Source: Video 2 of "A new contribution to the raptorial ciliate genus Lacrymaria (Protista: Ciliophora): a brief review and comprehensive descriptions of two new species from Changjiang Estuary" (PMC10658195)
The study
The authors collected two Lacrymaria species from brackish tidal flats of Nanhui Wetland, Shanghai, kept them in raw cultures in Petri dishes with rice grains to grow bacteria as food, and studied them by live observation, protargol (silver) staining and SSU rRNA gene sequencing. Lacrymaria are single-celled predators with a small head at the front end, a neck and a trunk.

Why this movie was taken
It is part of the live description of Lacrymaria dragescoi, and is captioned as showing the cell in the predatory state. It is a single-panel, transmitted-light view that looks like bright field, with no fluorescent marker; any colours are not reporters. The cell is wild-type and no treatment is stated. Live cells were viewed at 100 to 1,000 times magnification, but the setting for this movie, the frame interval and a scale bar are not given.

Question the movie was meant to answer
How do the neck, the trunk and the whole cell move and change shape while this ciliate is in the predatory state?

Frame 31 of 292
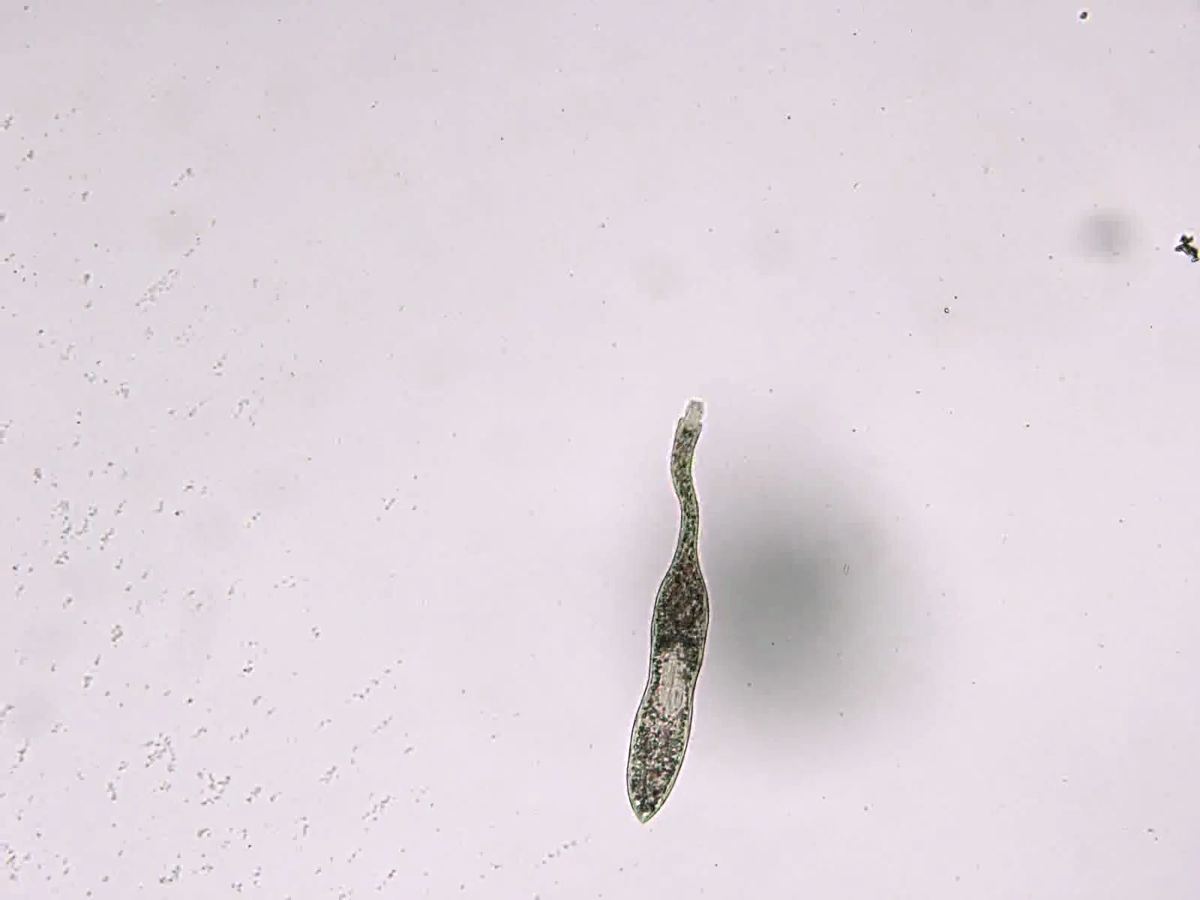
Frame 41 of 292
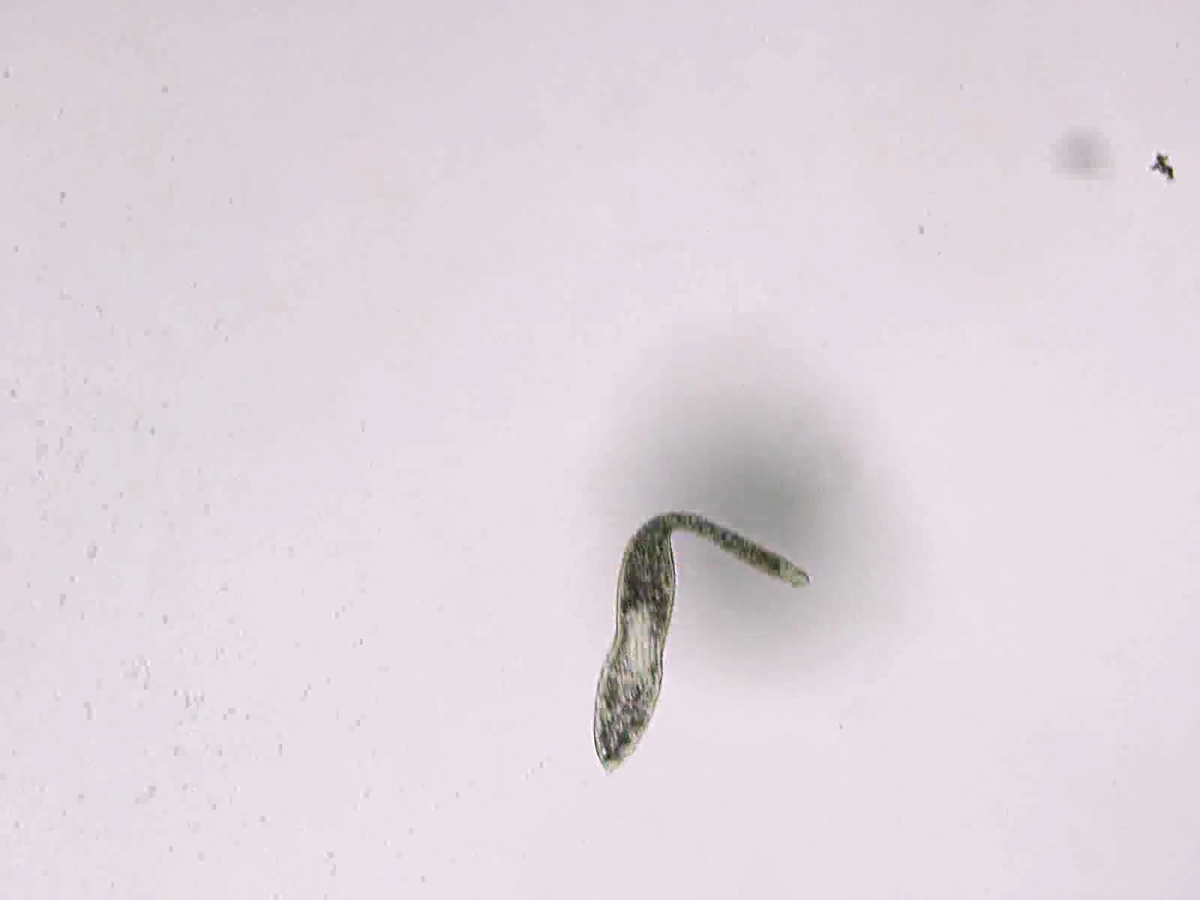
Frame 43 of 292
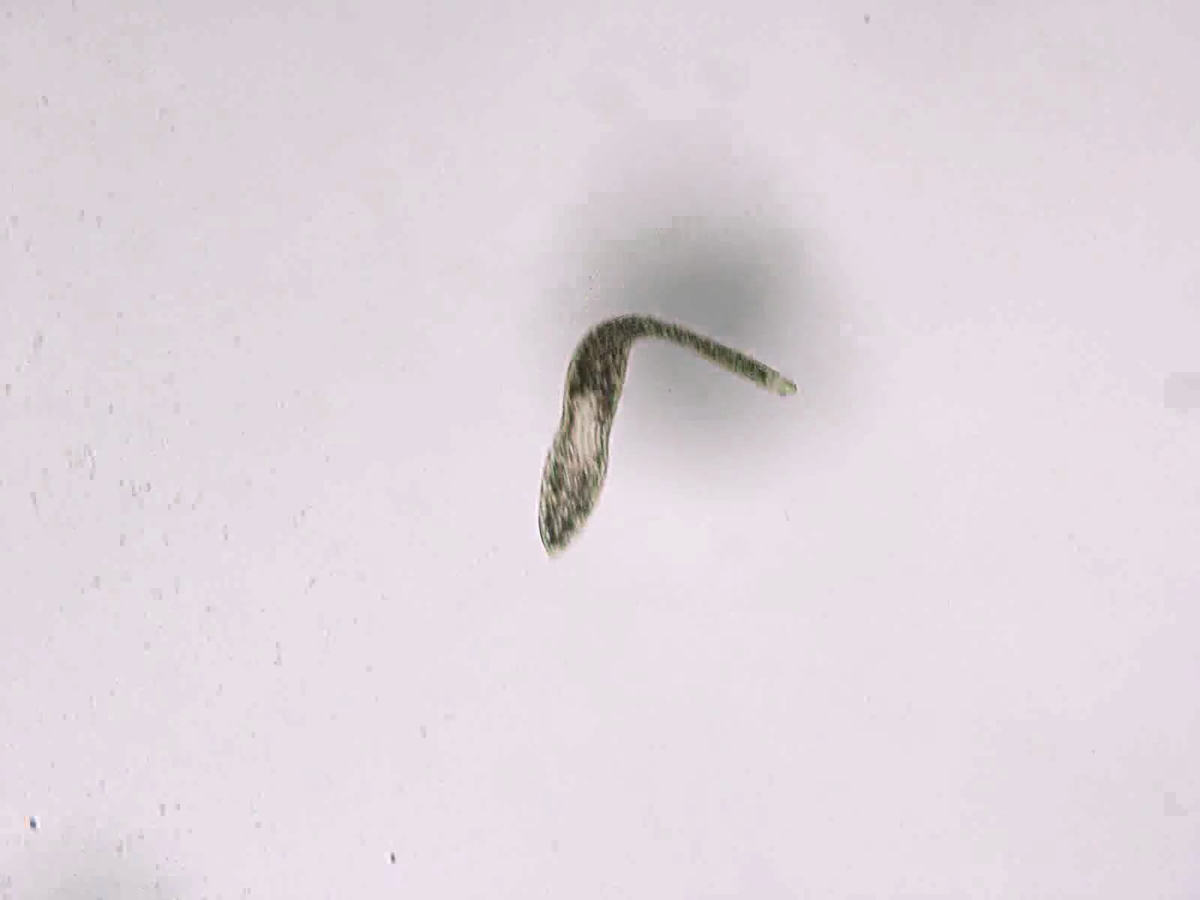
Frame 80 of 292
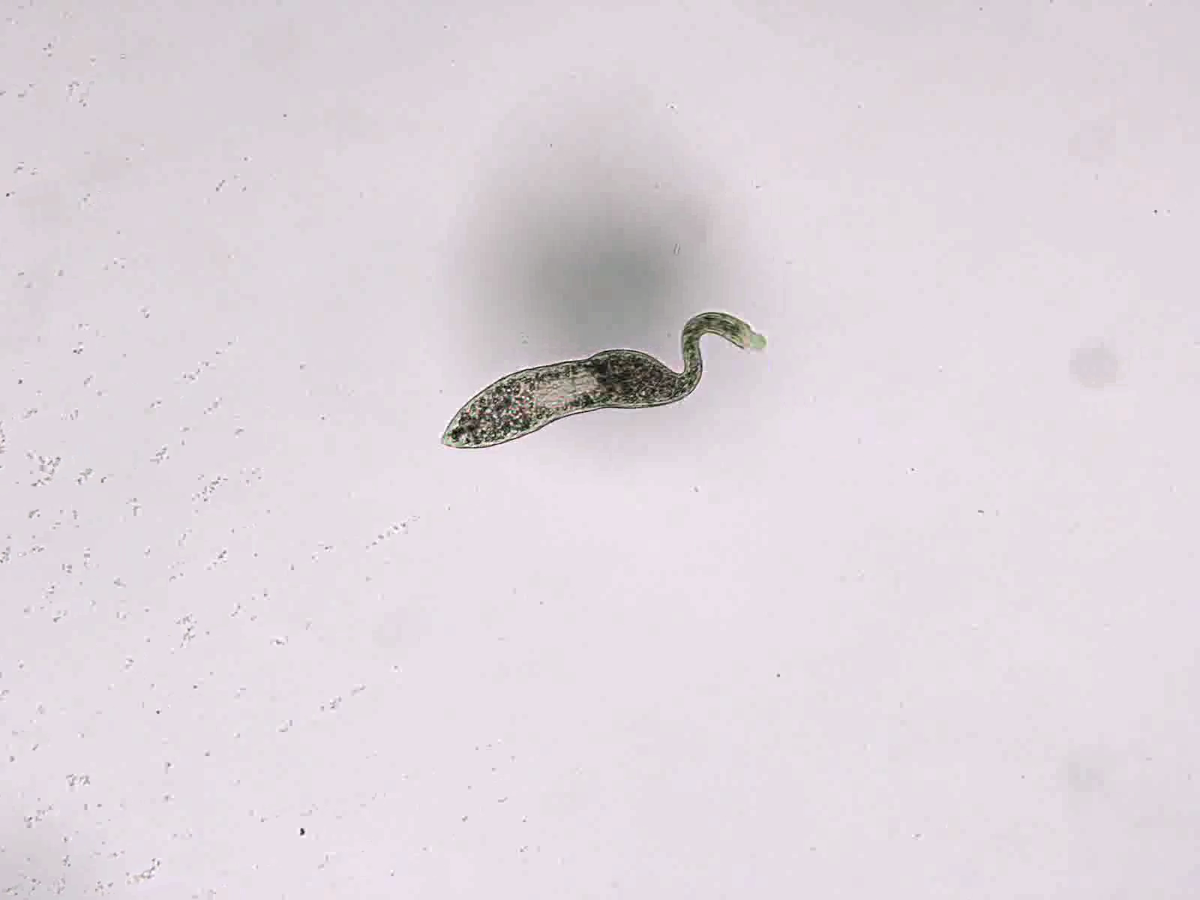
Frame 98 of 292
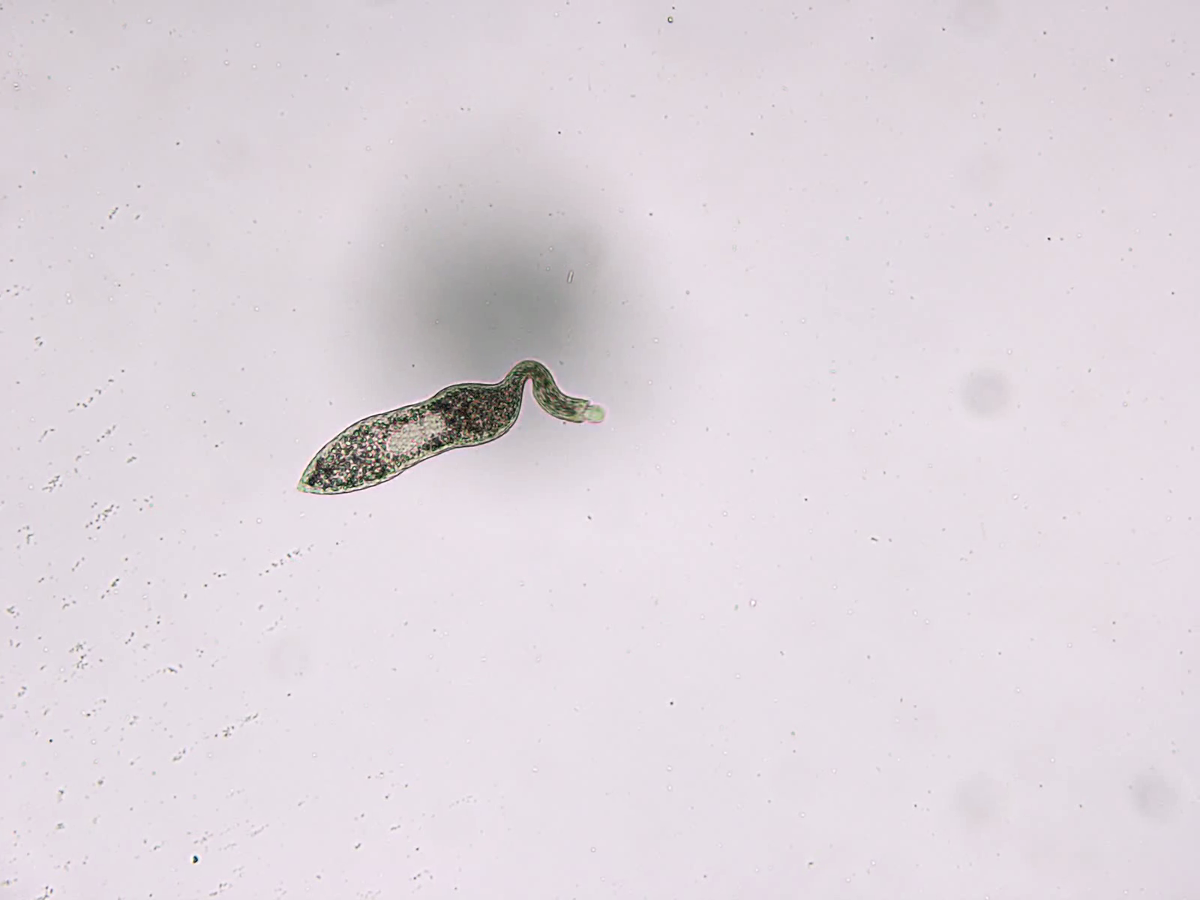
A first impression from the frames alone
The neck buckles as it withdraws, suggesting that the head is pushed back rather than only reeled in. Seen: nearly every sizeable retraction throws the neck into an S, a hook or a hairpin. Contour shortening is often only a fifth to a third, while the head retreats much farther. The early S shape recurs (31, 80, 98, 163, 175, 203, 242). Inference: a neck shortened only by evenly arranged internal fibres, dragging a passive head through fluid, would be under tension and should stay straight. Buckling instead implies compression from the head end, most simply by reversed head cilia, with neck shortening secondary or parallel. Off-axis or helical contractile fibres could also bend the neck, so this is a discriminating hypothesis, not proof. It would assign cilia and fibres different roles: cilia compress and fold, fibres set the length.

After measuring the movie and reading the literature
Ciliate's neck shortens first, then folds while backing
In six of six large withdrawals of one hunting single cell that began with a straight neck, the neck shortened while still nearly straight and then folded into an S or hook as its head and body moved backward; what pushes or pulls it could not be seen.

Lacrymaria hunts by throwing out and withdrawing a long neck. The first reader saw that withdrawal bends the neck and proposed that the head is pushed back, with shortening secondary or parallel. The tests that would settle the cause (flow at the head, a contractility block, deciliation, high-speed timing) cannot be run on this film, so cause is inferred.

The bending is genuine. Consecutive frames of one cell show a straight neck becoming an S, then a hook, without duplicated frames. I traced the midline. In six retractions from a straight neck, total contour fell 16-24%, neck contour about 30-40% and neck chord 46-59%, so the head retreats farther than the neck shortens.

The order corrects the reader. In six of six, shortening came first: 29-66% was complete while turning was below 40 degrees. One retraction that began already bent shortened and bent together. The reader named this order as a refutation; it does count against shortening being secondary. It is not decisive, because a stretchable rod pushed at its end also shortens before buckling.

Motion relative to the water favours some push. The head backs near its own axis in about 53 of 56 retraction frames, and its median speed does not fall (32 to 43 px/frame) while contour loss drops from 28 to 9. The trunk backs during folding in seven of seven retractions and 35 of 37 folded frames, but never in 112 straight-extension frames. Shortening alone should draw the trunk towards the head.

Several measurements cut the other way. At the first shortening step the trunk still moved forward in five of six. Head speed varied from 13 to 51 px per step, and sideways motion grew in late folds. In the L. songi movie, about ten of 13 straight-start retractions shortened first and three did not; its head slowed and left its axis once folded, while its trunk backed already in 15 of 18 straight frames.

The simplest inference is early shortening overlapping with ciliary reversal over the cell. Head cilia cannot be singled out, and spiral fibres could help bend the neck.

The source paper says the neck 'retracts rapidly' and shows one S-bent neck in Figure 5D; Figure 4 and the supplement add no sequence or mechanism. Coyle et al. 2019 on L. olor probably covers the mechanism, but I could confirm only its citation. What remains is a measured case in one cell of L. dragescoi, partly repeated in one cell of L. songi.

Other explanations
1. Contraction alone with a passive head: about 0.08. For: shortening first in 6 of 6, trunk still forward at onset in 5 of 6. Against: trunk backs during folding in 7 of 7, folding goes on with little contour loss.

2. Ciliary push alone, the soft neck recoiling and then buckling: about 0.20. For: head speed does not fall as displacement passes from shortening to folding; trunk backs. Against: nothing decisive in this film.

3. Off-axis or helical fibres actively bending the neck: about 0.15. For: kineties slightly spiral, broadly spiral on contraction (Fig. 4H and 5I); sideways head motion in late folds; looser head alignment in L. songi. Against: in early folds the head moves mainly along its axis.

4. Artefact of stage motion, projection or duplicate frames: about 0.02. Background drift is zero or small in most steps used, but large at 27-31. Out-of-plane tilt could hide contour and inflate the early shortening; it cannot make S shapes.

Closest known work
Nearest paper opened: PMC10658195 (the source; passages and Figs 4, 5 read). Same: flexible neck, rapid retraction, one S-bent neck in Fig. 5D. Left as new against it: the order (shortening, then folding), lengths and head and trunk motion; no mechanism.

Nearest paper not opened: Coyle et al. 2019 Curr Biol, 'Coupled active systems encode an emergent hunting behavior in the unicellular predator Lacrymaria olor'. Not found in the open collection; one recalled id, PMC7412912, failed. Its title is confirmed from the reference lists of PMC11077807 and PMC12661445. From memory, so only a lead: it couples ciliary and contractile activity, including compression on ciliary reversal. If so, the mechanism is already published for L. olor, and only the species and the measured hand-off are left.

Yanase 2018 (neck deformation of L. olor) and Qin 2024 (Lacrymaria cytoskeleton): citations only.

PMC11077807 and PMC12661445: opened by keyword; no neck buckling in the passages seen. PMC9663998: no match for Lacrymaria.

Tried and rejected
The first midline cut across tight hairpins (82, 246, 250, 267); a hole-preserving mask helped only in part, so those lengths were dropped. The first drift script failed and was rewritten with masked cross-correlation. For the pooled frame statistics, large stage moves were filtered by drift and correlation; the event at 27-31 was measured with 15-40 px/frame of drift subtracted. A claim of constant head speed was dropped: steps range from 13 to 51 px. A claim that whole-cell reversal starts with retraction was dropped: the trunk is still forward at onset in 5 of 6. Nine of ten searches, aimed at Lacrymaria or its mechanics, did not return Coyle 2019 or another mechanistic Lacrymaria paper; the tenth sought the Coyle 2020 review and did not return it. Only the first 220 of 393 frames of Video_1 were measured.

